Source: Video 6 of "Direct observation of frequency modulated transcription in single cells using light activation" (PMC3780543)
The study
The authors use single-molecule imaging of RNA in fixed and living human U2-OS cells to study how a steroid receptor controls transcription of a reporter gene. The cells carry a chimeric ecdysone receptor, which is activated by the ligand ponasterone A. The reporter RNA contains 24 MS2 stem loops.

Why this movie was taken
Elsewhere in the study the reporter is integrated into the genome by lentivirus; here the same plasmid is transiently transfected, so it is not integrated into chromatin. The cell constitutively makes MS2 coat protein fused to YFP with a nuclear localization signal (shown in grey), so the nucleus has a general background signal; the protein binds the stem loops, and newly made reporter RNA gathers it into a point of light. The matching figure gives 50 µM ponasterone A added at 0 min; the movie caption does not repeat the dose. Single panel, single z-plane, 200 ms exposure, 37°C, one frame every 10 min for 2 h (13 frames, clock printed). Scale bar 4 µm.

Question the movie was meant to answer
Does the MS2-YFP signal in the nucleus change after the ligand is added to a cell with an unintegrated reporter, and if so when, where and how does it behave over time?

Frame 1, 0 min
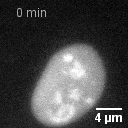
The U2-OS nucleus here is poised but probably not yet transcribing its reporter. It holds a chimeric ecdysone receptor, transiently transfected plasmids carrying the reporter, and a pool of MS2 coat protein-YFP imported by its nuclear localization signal. When ponasterone A enters the cell and binds the receptor, the receptor should recruit coactivators and RNA polymerase II to the reporter promoter. Each transcript then folds 24 stem loops, and coat protein binds them as dimers, so several nascent RNAs on one template would concentrate YFP into a compact spot. Because these plasmids are not integrated into a chromosome, the experiment asks how a template outside its normal chromosomal setting responds to ligand, and with what timing.

At 0 min the coat protein fills the nucleoplasm and is nearly absent from the cytoplasm, as expected of a free, imported pool. It is also enriched in several irregular bodies, one to a few micrometres across. These are probably nucleoli, where NLS-tagged coat proteins often collect without target RNA, although the smaller, rounder ones could in principle be something else. I see no sharp point clearly distinct from them, so there is no convincing transcription site in this focal plane; weak basal synthesis, or a site out of focus, would escape detection.

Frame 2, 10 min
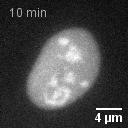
Ten minutes after ligand, the reporter shows no detectable response: the nucleus has no new compact focus of coat protein. All the coat-protein-rich bodies seen before ligand are still there in the same arrangement, having shifted together with the nucleus by 2–3 µm, through cell movement or stage drift. Their persistence and irregular, micrometre-scale outlines support the nucleolar reading and argue against ligand-induced transcription sites. The large body near one nuclear edge now shows its looped outline and darker interior more clearly, most likely from a slight focus change rather than remodelling.

The silence does not mean the receptor is idle. Ponasterone A may already be bound, but a visible site also needs promoter activation, polymerase elongation through the stem loops and enough nascent RNAs gathered on one template. Weak early transcription could be hidden by the free coat protein, or lie outside this single plane.

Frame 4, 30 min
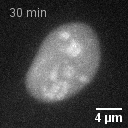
The reporter still has no unmistakable transcription site 30 min after ligand, and the coat protein pool has not measurably redistributed. The probable nucleoli keep their arrangement and nearly all their enrichment: the largest remains about 1.4–1.5 times as bright as the surrounding nucleoplasm, and the looped body stands out at least as well as it did before ligand. Only one of its small neighbours looks weaker. The small body at the nuclear margin faded at 20 min and recovered by 30 min, the kind of flicker that a slight focus change would give.

The whole nucleus held its brightness between 10 and 20 min, then dimmed by about a tenth by 30 min. Bodies and nucleoplasm dimmed nearly in proportion, as bleaching would make them; coat protein drawn selectively out of the bodies by new RNA would instead have lowered their contrast. So if reporter RNA is being made, there is too little of it to shift the pool visibly.

The largest body contains a slightly brighter grain near one edge, and a few faint specks lie in the nucleoplasm. None exceeds the texture already present at 10 min, so only persistence or growth would show that the receptor has activated the reporter.

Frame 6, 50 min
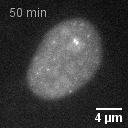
The reporter is now clearly responding: by 50 min after ligand, coat protein has gathered into sharp foci absent before ligand, as expected if the activated receptor is driving synthesis of stem-loop RNA. The strongest appeared by 40 min as a single point at the edge of the most prominent probable nucleolus, and by 50 min it is a brighter pair. It could be two active plasmids, a plasmid cluster, or RNA lingering beside its template.

Several weaker puncta are scattered through the nucleoplasm, nearly all first distinct at 50 min. They may be weakly active plasmids or individual released RNAs, since 24 loops can hold up to 48 YFPs; one frame every 10 min cannot separate these.

The probable nucleoli have meanwhile begun to lose contrast, first at 40 min along with the first focus. By 50 min they have lost roughly half of their excess over the nucleoplasm. Newly made RNA titrating coat protein out of them would explain this timing, and the nuclear margin stays equally sharp, which argues against simple defocus. The nucleoplasm itself dims by a little over a tenth per frame, a loss that began before any clear focus, so bleaching is the easier explanation for that part.

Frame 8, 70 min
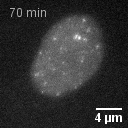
The ligand-activated receptor is sustaining reporter output, and more sites are visible by 70 min. The strong pair has stayed in place within the nucleus since 50 min and is now a small cluster, with a neighbouring focus that was faint at 60 min and is clearer now. This persistence favours several active plasmids, or one plasmid aggregate, over a single RNA passing by its template.

A few weaker foci, near the nuclear pole and along both flanks, also recur at similar relative positions and brighten, so they are probably active plasmids too. Many other puncta in the opposite half of the nucleus cannot be matched from frame to frame; they may be released RNAs, mobile plasmids or sites crossing the focal plane.

The probable nucleoli have now almost vanished, which fits RNA competing for the coat protein they held. The nucleoplasm also keeps dimming, but by the same 12–15% per frame as when foci were few or absent, and the visible foci hold only a few per cent of the nuclear signal. Capture at these sites therefore cannot account for the dimming; bleaching probably does much of it. The cytoplasm shows no clear gain that would indicate export of coat protein-bound RNA.

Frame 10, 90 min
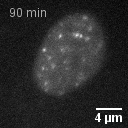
The reporter is still being transcribed 90 min after ligand, but its sites no longer change together. The main cluster holds its arrangement and brightness while the nucleoplasm loses about a quarter of its signal, so if bleaching dims both, the RNA held there is probably still increasing. Its neighbour brightens at 80 min and falls back by 90 min. Meanwhile the focus at the nuclear margin on the cluster-free flank strengthens at both 80 and 90 min, and the one between it and the cluster sharpens by 90 min after looking diffuse at 80 min. Plasmids therefore probably fire independently, even with the same ligand and nucleus.

The recurrent site on the opposite flank fades at 80 min and is only a diffuse trace by 90 min. Several foci on that side and near the pole also blur, so a focal shift or nuclear tilt could explain this as well as a stop in activity.

The probable nucleoli have now reversed: by 90 min most are darker than the surrounding nucleoplasm. Neither proportional bleaching nor blur would turn an enriched body into a depleted one. More likely little free coat protein remains, and much of what fills the nucleoplasm is bound to RNA that these bodies do not take up. The cytoplasm still shows no clear gain.

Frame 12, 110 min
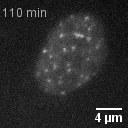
The reporter is now active at more resolvable sites, while its strongest site no longer dominates. In the nuclear interior, a diffuse patch at 90 min resolves by 100 min into a focus with a fainter neighbour, and both are distinct by 110 min. The first lies where a weak focus was already present at 70–80 min, so it is probably a slow-building site; the neighbour is the better candidate for late activation, though a small focus change could also sharpen it. The main cluster keeps its place but becomes an elongated row with lower peaks. It dims less than the nucleoplasm does, so bleaching is enough to explain the drop and there is no evidence that its RNA output is easing.

Many weak puncta in the opposite half of the nucleus can now be matched from 90 to 110 min, after allowing for nuclear movement. Freely diffusing RNAs should scramble over 10 min, so I now favour confined plasmid templates for most of these over released RNAs. A focus is again visible on the opposite flank, so its earlier loss need not have been permanent shutdown.

The former bright bodies are now clear dark areas, 15–40% below the nucleoplasm, including one directly bordered by the main cluster. This strengthens the view that RNA-bound coat protein is kept out of them. The cytoplasm still shows no clear gain.

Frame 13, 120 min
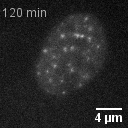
The reporter is still being transcribed two hours after ligand, with no sign of a general shutdown. Most foci from 110 min can be matched at 120 min. The main cluster again separates into two parts, and it dims no more than the nucleoplasm around it.

Individual sites still change separately: one just inside the focus on the cluster-free flank fades, while a diffuse one deeper in and another on the opposite flank sharpen. The flank focus itself dims only about as much as the nucleoplasm, so it need not have changed its output. Independent plasmid firing could explain the other changes, but so could small movements through the single plane. Several weak foci have shifted by up to about half a micrometre, and the interior pair is about 0.3 µm closer together, consistent with templates moving within confined regions.

The former nucleolus-like bodies remain dark, at roughly 60–80% of the nucleoplasm, so the distribution of coat protein before ligand has not returned. Overall, this unintegrated reporter shows clear sites only from about 40 min, then sustained, multi-site output. Lack of integration therefore did not give an immediate visible response here, although early weak synthesis may have been hidden by free coat protein.

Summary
Ponasterone A activates the ecdysone receptor, which drives RNA synthesis from the transfected reporter; MS2 coat protein-YFP binds the RNA's stem loops and gathers wherever that RNA accumulates. At 0 min the coat protein filled the nucleoplasm and concentrated in several bodies, probably nucleoli. No convincing reporter site was visible through 30 min, and the bodies kept their contrast. A sharp focus appeared by 40 min beside the most prominent body, just as the bodies began to fade; it became a pair by 50 min and then a small cluster. More foci appeared, and by 70 min the bodies had almost vanished. By 90 min most were darker than the nucleoplasm, and by 120 min they stood at roughly 60–80% of it. From 70 to 120 min individual foci strengthened, faded or sharpened on their own schedules, while the main cluster persisted. The nucleoplasm lost about three quarters of its signal, at a nearly steady 12–13% per frame from 20 min on, much of it probably bleaching. At 120 min many foci remained, most probably active plasmids or plasmid clusters, with no clear cytoplasmic gain.

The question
Yes, the signal changes. It moves from a diffuse pool and probable nucleoli into many discrete nuclear foci, and the probable nucleoli turn from enriched to depleted. Sites are absent at 0 and 10 min, unconvincing at 30, first clear at 40, multiple by 50 and 70, and still numerous at 120 min. They are scattered across the nucleus, mostly keep their relative positions, and vary individually in brightness. The movie answers when, where and how clearly for this cell and plane. It answers only partly on mechanism: without an untreated cell, ligand dependence is inferred from timing; plasmids are unlabelled; and 10-min sampling cannot resolve bursts. The steady dimming began before the first clear focus, and visible foci hold only about 6% of the remaining nuclear signal at the end, so the dimming itself does not measure RNA capture. Export is not seen here, although released mRNPs are estimated to take 6–50 min to travel from gene to pore (PMC5501912), and the study's longer movie of a transfected reporter does show cytoplasmic puncta by 90 min. Lack of integration did not visibly abolish the delay, but no integrated reporter is shown for comparison.

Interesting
1. Probable nucleoli lost coat protein as foci appeared and then became darker than the nucleoplasm. Reporter RNA may titrate it from a weakly bound nucleolar pool and hold it in particles that nucleoli exclude. Fairly sure of the reversal, which neither proportional bleaching nor defocus would give; moderately sure of the cause. In the longer movie of a transfected reporter, a nucleus without foci kept its bright bodies while a responding one lost them. Test with a nucleolar marker, z-stacks and a reporter lacking stem loops.

2. Foci became visible and changed at different times in one nucleus. In the interior pair, one member was weakly present from 70–80 min, while the other became distinct only at 100–110 min. Each plasmid may activate stochastically despite shared ligand, or late sites may have needed to accumulate RNA or enter focus. Moderately sure of the asynchrony, less of its cause. Test with labelled plasmids, fast z-stacks and a second RNA colour.

3. Most matched foci kept their arrangement, and the main cluster began at the edge of a probable nucleolus and stayed there. Plasmids may be tethered or confined, perhaps aggregated there. Fairly sure of confinement on this timescale; the nucleolar link rests on one site and could be chance. Test by tracking labelled plasmids every few seconds and by DNA FISH with a nucleolar marker across many cells.

